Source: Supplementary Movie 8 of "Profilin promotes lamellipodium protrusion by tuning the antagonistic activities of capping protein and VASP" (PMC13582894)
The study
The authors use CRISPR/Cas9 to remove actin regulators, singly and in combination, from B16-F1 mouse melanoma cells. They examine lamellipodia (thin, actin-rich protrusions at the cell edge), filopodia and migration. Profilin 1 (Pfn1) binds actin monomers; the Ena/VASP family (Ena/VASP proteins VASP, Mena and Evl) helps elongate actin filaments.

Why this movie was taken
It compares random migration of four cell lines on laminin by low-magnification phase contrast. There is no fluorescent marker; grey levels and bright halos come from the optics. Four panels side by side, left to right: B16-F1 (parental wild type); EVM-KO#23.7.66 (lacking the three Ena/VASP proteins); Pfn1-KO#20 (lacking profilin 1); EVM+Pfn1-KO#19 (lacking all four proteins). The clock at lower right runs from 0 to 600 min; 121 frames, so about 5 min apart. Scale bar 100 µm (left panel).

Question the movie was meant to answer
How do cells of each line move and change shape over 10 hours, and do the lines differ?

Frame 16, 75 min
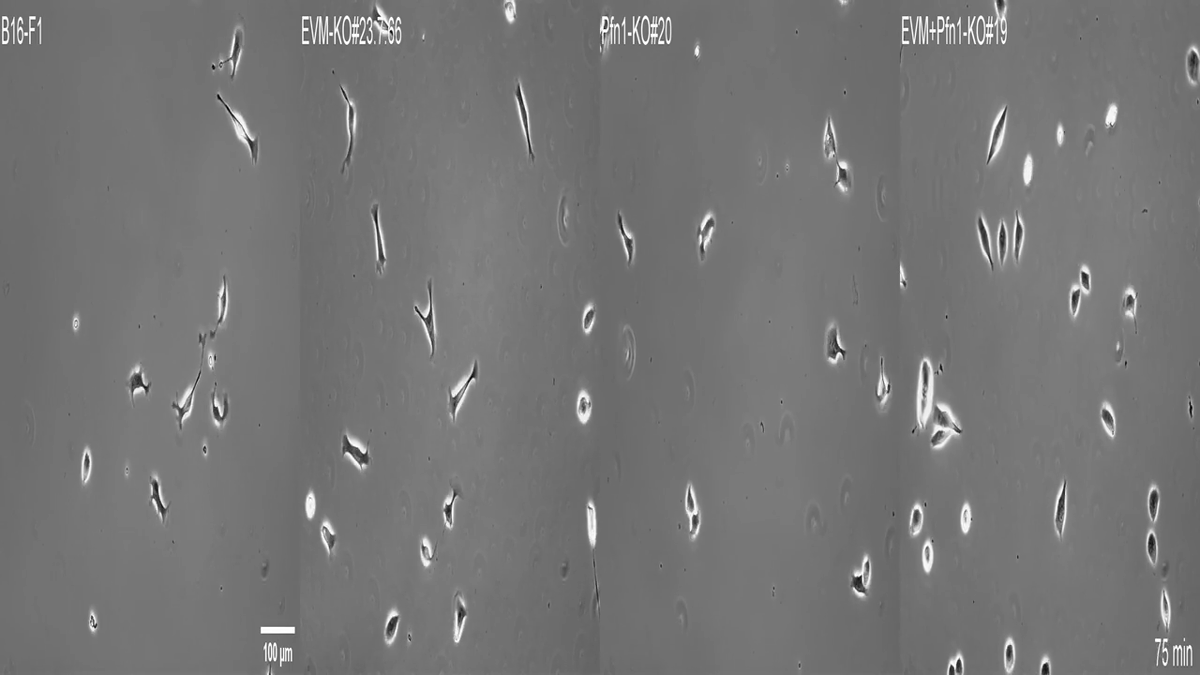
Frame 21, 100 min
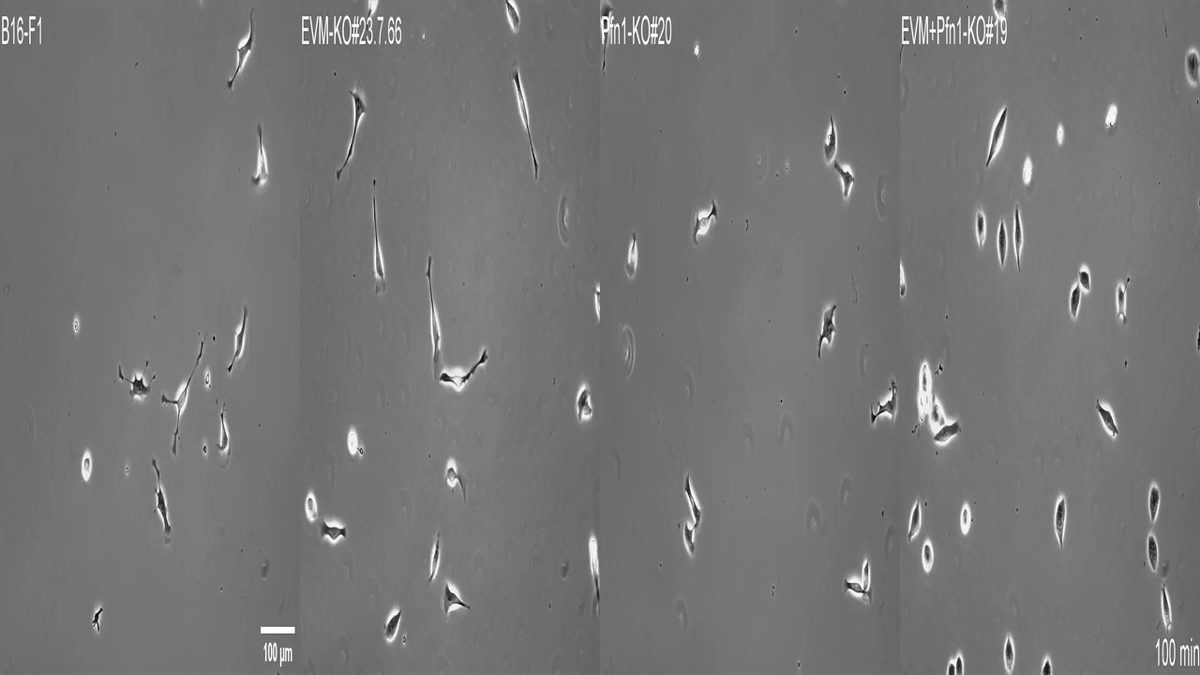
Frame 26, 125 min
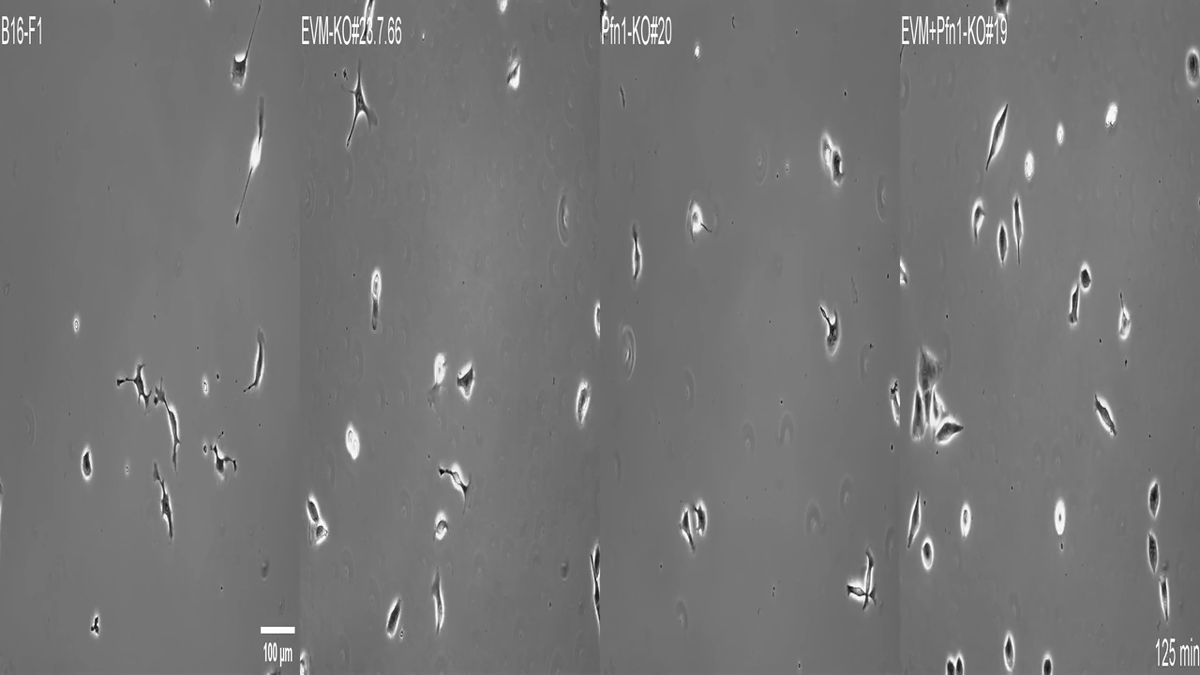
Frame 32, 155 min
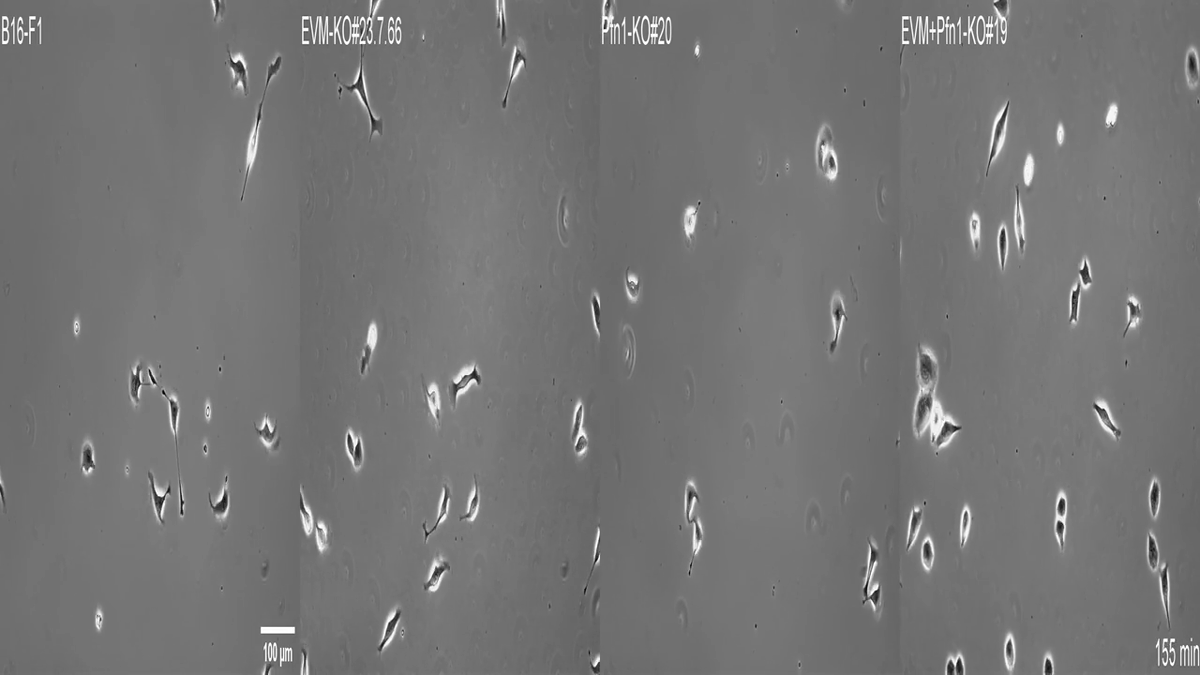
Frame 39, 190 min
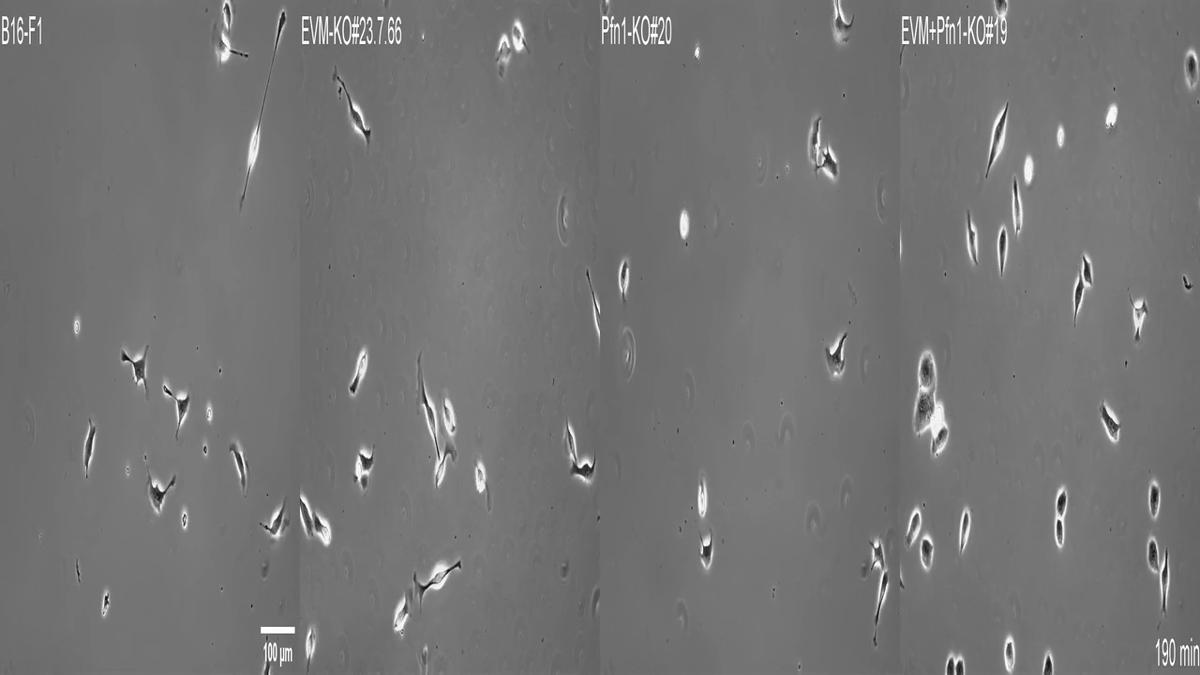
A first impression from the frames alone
A severed lamellipodial fragment seems to persist for over 9 hours and to start moving again late. Notes 1-2 describe the fan left behind as a small adherent fragment. Following that spot through the contact sheets, a small body stays near the same place from about 50 to 470 min. It then shifts steadily in one direction, away from the near edge of the field, until about 530 min and stops again. If it is the same piece, a fragment that probably has no nucleus kept adhesion for hours and switched from rest to directed motion. Keratocyte fragments are known to switch between resting and moving states, but a switch after about 7 hours of rest in a melanoma fragment would be unusual. It may instead have loosened and drifted, or contain a nucleus.

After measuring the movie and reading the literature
Torn-off cell piece rounds up, then drifts
One piece torn from a melanoma cell stayed in view for over nine hours and changed shape actively for about the first three, but its late "restart" is best explained as passive drift: it was round, moved along the same line as two loose particles and ended as a still, dark body.

When a migrating cell pulls apart, the stranded piece can stay active for a while. The first reader proposed that one such wild-type piece survived over nine hours and then switched from rest to directed movement. Persistence is seen; the restart is most likely drift. This rests on one piece, and the decisive control, a loose particle beside it in the same minutes, could not be found.

Identity is secure. The fan at the end of a long thread separates at 40-45 min, and the same body is followed in every frame to 600 min. Until about 145 min, and again at 170-225 min, it is angular and restless, with median steps of 1.2 and 2.0 um/min, so it was not simply resting. Near 205-225 min it moved toward the near edge while a free speck nearby moved the other way, which favours active crawling. From 225 to 465 min it is mostly rounded, moving 11 um net.

The late movement, 465 to 535 min, covers about 218 um at 3.1 um/min. The piece is round and bright, with no spread front. Its direction, 2.0 degrees left of the panel's long axis, matches 2 of 2 hand-checked loose particles: a free speck at -2.2 degrees, and a ring-shaped particle, still for 72 frames, that came loose at -2.9 degrees. Fixed marks did not move. Whole-cell averages in Supplementary Fig. 10 are about 1.3-1.5 um/min. On stopping, the body turned dark and then hardly changed.

Several results go against a simple flow. The particles' speeds differ from the piece's. The ring particle later veered about 9-10 degrees right and had nearly stopped when the piece set off. Automatic tracking gave 5 of 6 upward tracks in this panel and downward tracks elsewhere. I put passive motion at about 88%.

In 1 of 2 other movies, another severed piece persisted for hours, but it darkened before it slid, its identity across a cell contact was judged by eye, and drift was not tested. Movie 7 was uninformative.

Absence of a nucleus is inferred from origin and size, as is death at the end. What I read of the source paper says nothing about fragments. Resting and moving fragments are known from keratocytes, and nucleus-free cells can migrate. What is left is a modest example. A nuclear dye, a viability dye and LifeAct would settle it.

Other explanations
Renewed directed crawling (about 6%): straight path of about 70 min, but no lamella or dark contact, and the line matches loose particles.
Pulling by a leftover thread to the parent (about 5%): the path runs toward the parent's position, but no thread is visible in frames 93-108, and the ring particle moved the same way without a parent. A thread too thin to see is not excluded.
Different object or splice: rejected by frame-by-frame continuity.
Stage drift: rejected.
Nucleus present (about 8%, compatible with passive drift): it arose from the end of a thin thread while the large body stayed behind and lived on, and its rounded area was about 40% of the parent's. Untested.

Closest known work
Nearest opened: PMC5206284 (in part), a model paper that describes keratocyte lamellipodial fragments as either stationary and round or moving and crescent-shaped, and notes they move until they run out of energy. Same: fragments without a cell body can rest or move. Different: keratocytes, drug-induced; our late mover is round, bright and aligned with loose particles.
PMC7500557 (in part): says the nucleus may be dispensable for polarization and 1D and 2D migration, citing earlier work. Different: mass enucleation, no fragment fate.
Abstract only: PMC4552846, cut anucleate Dictyostelium and leukocyte fragments bleb; PMC10093843, melanoma cells produce large vesicular bodies, up to over 10 um; PMC13419584, motile neutrophil cytoplasts.
From memory, unchecked: autonomous movement of 3T3 fragments (Albrecht-Buehler 1980).
Left as new: only that one piece, torn off without a drug, remained active about 3 h and in view over 9 h in this cell line.

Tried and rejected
Automatic linking of moving specks in all panels gave mixed directions: 5 of 6 upward in panel 1, with downward tracks there and in other panels; some links may be cell edges, so I relied on 2 hand-checked particles. It found no panel-1 track within frames 94-108.
A second wild-type piece (severed frames 33-35) re-spread and moved up at frames 44-50 with a dark leading end. It may have crawled or drifted; it moved with the particles' direction, so it is evidence for neither.
A small body entering at the lower edge (frames 76-79) rounded and was dark by frame 94; origin unknown, not counted.
A shared life sequence was dropped: in Movie 2 the piece darkened before sliding.

